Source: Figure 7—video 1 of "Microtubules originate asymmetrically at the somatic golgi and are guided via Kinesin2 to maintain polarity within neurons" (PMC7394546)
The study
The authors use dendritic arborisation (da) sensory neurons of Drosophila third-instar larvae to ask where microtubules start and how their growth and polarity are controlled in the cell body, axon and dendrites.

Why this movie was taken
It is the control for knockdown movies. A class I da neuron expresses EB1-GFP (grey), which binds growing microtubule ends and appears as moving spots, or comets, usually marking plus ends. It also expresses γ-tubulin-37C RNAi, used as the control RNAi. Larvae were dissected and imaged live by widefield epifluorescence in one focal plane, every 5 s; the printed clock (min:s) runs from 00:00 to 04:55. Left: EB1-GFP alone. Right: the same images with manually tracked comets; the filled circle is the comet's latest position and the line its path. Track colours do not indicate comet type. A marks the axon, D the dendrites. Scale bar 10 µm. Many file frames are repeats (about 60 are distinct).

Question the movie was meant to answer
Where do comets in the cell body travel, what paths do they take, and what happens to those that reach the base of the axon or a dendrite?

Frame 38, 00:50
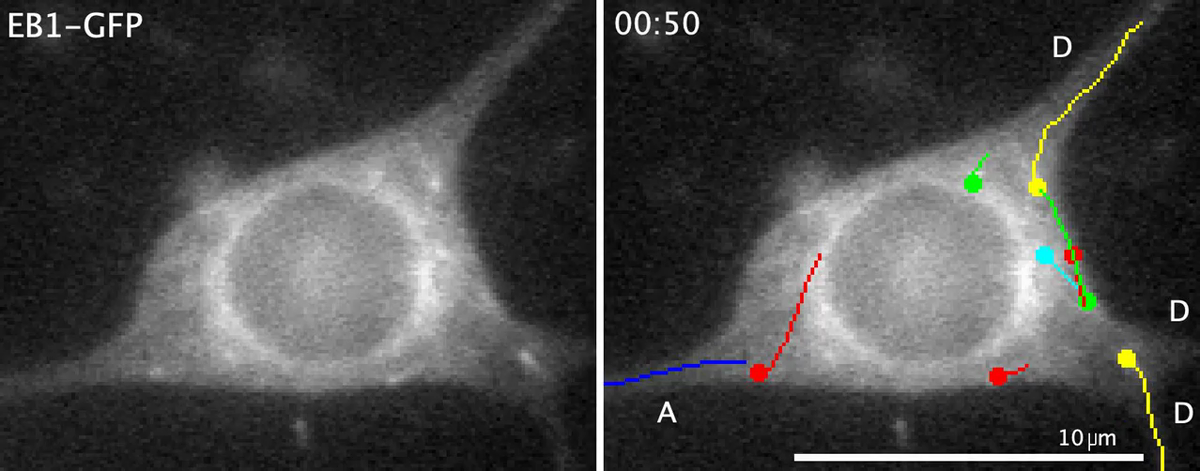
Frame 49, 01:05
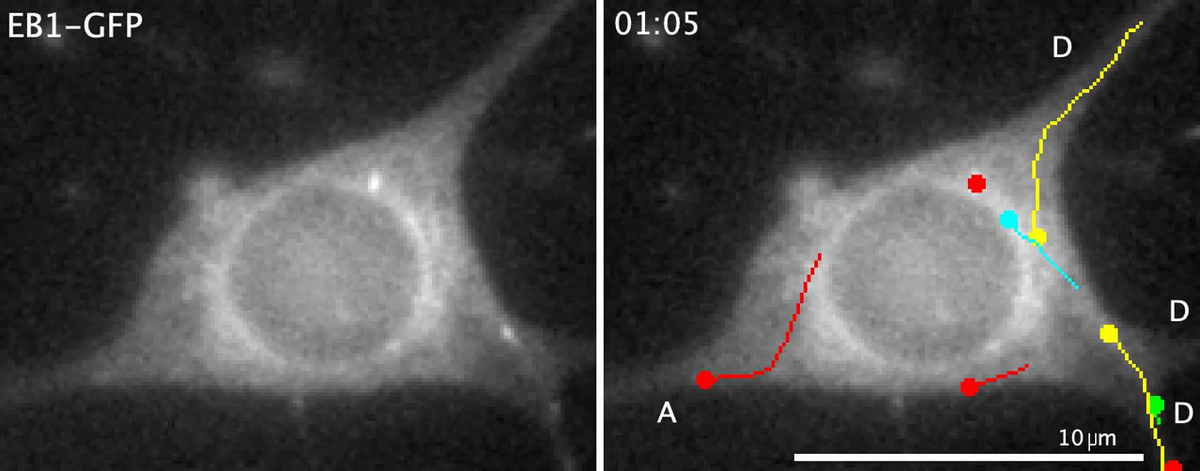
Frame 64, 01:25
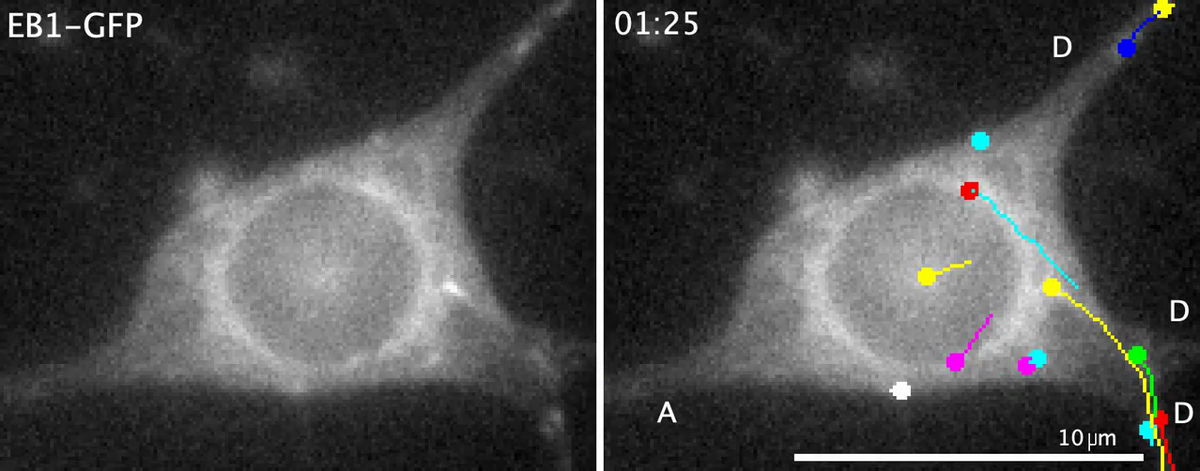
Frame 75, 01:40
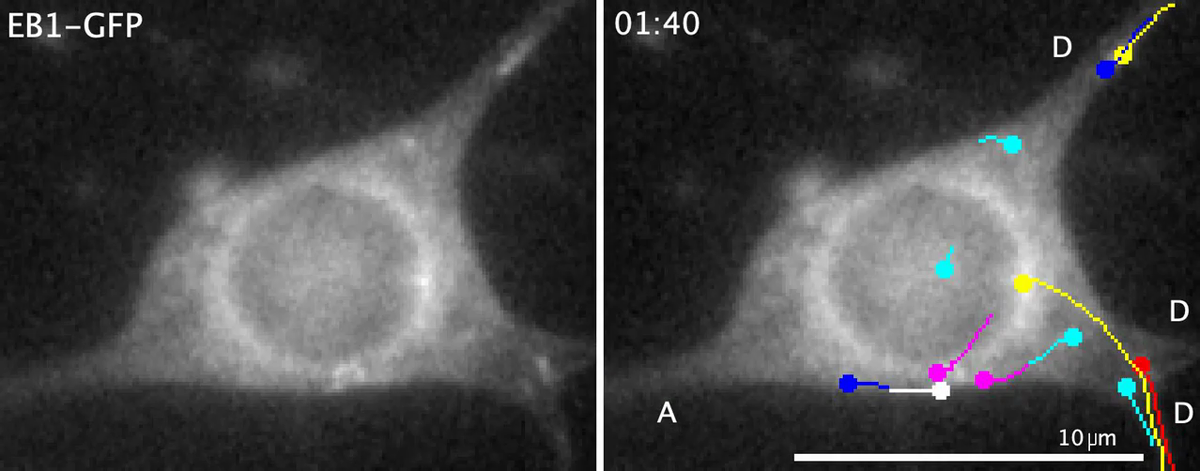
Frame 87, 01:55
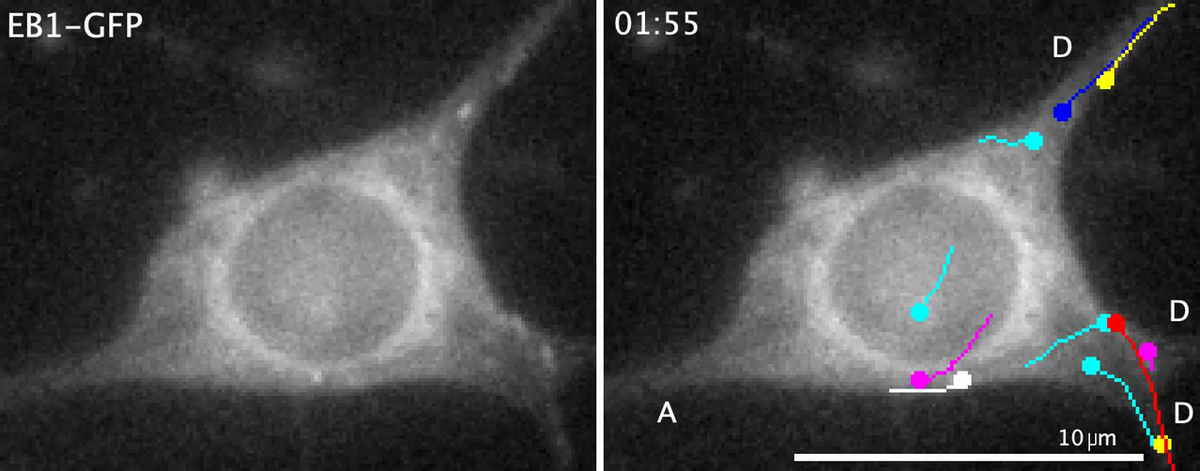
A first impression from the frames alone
Each tracked soma comet that ends at a dendrite base does so with an incoming dendritic plus end close by, and the incoming one survives. The clearest soma comets ending at dendrite bases were last seen near 00:40, 01:00, 01:55, 02:00-02:05, 02:45 and 04:40. In each case a dendrite-derived plus end was about 0.3-1.2 µm away and approaching, and it then grew on into the soma. The four at the middle dendrite also end within roughly half a micrometre of each other, several minutes apart. General catastrophe on an opposing array predicts losses there whether or not an incoming tip is present. Loss timed to an arriving tip would instead suggest tip-tip interference, competition for the same track or for tip factors, or steering back alongside the incoming tip. Chance remains possible because incoming tips are frequent, and two close comets are easily merged in manual tracking. A soma comet passed an incoming tip unharmed at 02:35, away from the base, so meeting alone is not enough.

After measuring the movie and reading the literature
Outgoing microtubule tips often end near incoming tips
In one control fly neuron, 8 of 9 growing microtubule tips that stopped at the mouth of a dendrite were tracked to within about 1.2 µm of a tip arriving from the dendrite, but half of the six clearest had faded before the two met, so whether the arriving tip causes the loss is untested.

The tests that would settle this could not be run: there is no second control movie with tracked incoming comets, no label for microtubule shafts and no faster or three-dimensional imaging. The one testable comparison, Kap3 RNAi, does not clearly repeat the effect (p=0.11).

Microtubules that start in the cell body of these neurons rarely enter dendrites. The first reader noticed that, in the control movie, each comet stopping at a dendrite base does so beside a comet arriving from the dendrite. In the drawn tracks this is largely true. All six listed losses have an incoming comet 0.46 to 1.15 µm away in the last tracked frame, and it continues. I found three more endings: two also have a near partner (0:25 and 0:15), and one short track at the lower base has none within 1.8 µm. So the count is 8 of 9 endings in one cell. At 0:15 an incoming track itself ends about 1.3 µm from a soma comet whose track continues.

An incoming tip lies within 1.25 µm of any base almost half the time. Shifting the tracks in time matches the observed count in 2 of 60 shifts, including the unshifted one (p=0.033); mean distance gives p=0.067. Near a base, 8 of 14 tip-near frames are endings versus 1 of 22 tip-far frames, but the frames are dependent and the tracks were chosen because they ended there. The excess is modest.

The raw images weaken a contact trigger. In 3 of 6 listed events the comet fades first: the one drawn to 1:00 has reached background by 0:55 with its partner 1.5 µm off, the one drawn to 2:00 dims while its partner is more than 1.1 µm away, and the one drawn to 4:40 is already gone with 1.15 µm remaining. In the other three, spots merge, so loss and overlap cannot be told apart.

In Kap3 RNAi one pair clearly passes head on at 1:35 and both grow on. A second pass is seen only in the tracks, and in a third meeting the incoming track ends instead. These passes fit tip interference through Kinesin-2, but equally the authors' model, in which Kinesin-2 on the outgoing end pulls against an opposing shaft. Fig 7A happens to show one such pair and Fig 8B allows a 'growing or stable' partner. I found no measure of tip timing there or in seven searches.

My reading (about 65%, inferred): stalling on the opposing array, with arriving tips as frequent bystanders. Interference by the arriving tip remains possible (about 20%).

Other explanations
1. Kinesin-2-dependent interference triggered by the incoming tip, about 20%. For: the excess coincidence and the 3 of 6 close encounters; in Kap3 RNAi one pair passes head on (0.53 µm at 1:35), both seen separately afterwards in the raw images as the outgoing one enters. Against: early dimming in 3 of 6; one loss with no tip; no repeat (p=0.11). The Kap3 pass is equally predicted by lattice stalling. A second Kap3 pass (0.15 µm at 5:25) is in the tracks, but the outgoing spot is not clearly separate afterwards. In a third meeting (0.37 µm at 0:40) the outgoing comet goes on and the incoming track ends soon after, the reverse of the claimed outcome.

2. Tracking, merging and selection as the whole cause, about 12%. For: spots merge at about 0.5 µm and the 1:00 end is not visible. Against: comets at 4:35, 1:50 and 0:35 are separate visible spots that then disappear.

3. Steering back alongside the incoming tip, about 3%. The blob at 2:45-2:50 elongates and moves inward, so it is not excluded, but no U-turn is resolved.

4. Leaving the focal plane could contribute to any of these and cannot be excluded in one plane. Drift is only about 3 px and mean intensity is flat.

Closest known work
PMC7394546 (source; opened): nearest. Same: soma comets stop at dendrite bases against opposing microtubules, dendritic ones grow in, and exclusion depends on Kinesin-2. Left as new: only the tip-timed coincidence (8 of 9 track endings in one cell), unproven.

PMC5940173 (Weiner 2018; opened). Same: Kinesin-2/Apc links growing plus ends to microtubules in da neurons. Differs: steering along stable microtubules at branch points, not encounters of growing tips. Mattie 2010, Weiner 2016, Chen 2014 and Doodhi 2014 were seen only through citations, not opened.

PMC6200392 (PRC1-Kif4A; opened). Same: events when antiparallel plus-end tags meet. Differs: in vitro sliding stalls; not loss of growth, and no one-sided survival.

PMC6216294 (abstract only): opposing kinesin complexes and catastrophe at fission yeast cell ends; not opposed tips.

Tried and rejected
Drift, bleaching and repeated frames as a cause: rejected. First automatic linking merged distinct same-colour tracks and was tightened; some occluded endings were entered by hand. An automatic in/out classifier on the control found only part of the events (5 endings in 11 near frames, 0 in 17 far; p=0.005) and is supporting only. EB1 gain by the incoming comet at loss: no consistent jump, unreliable where spots overlap. Kap3 near/far: not significant, and depends on links with colour swaps. Tests that could not be run: other control cells, shaft label, faster or 3D imaging, severing of a dendrite.

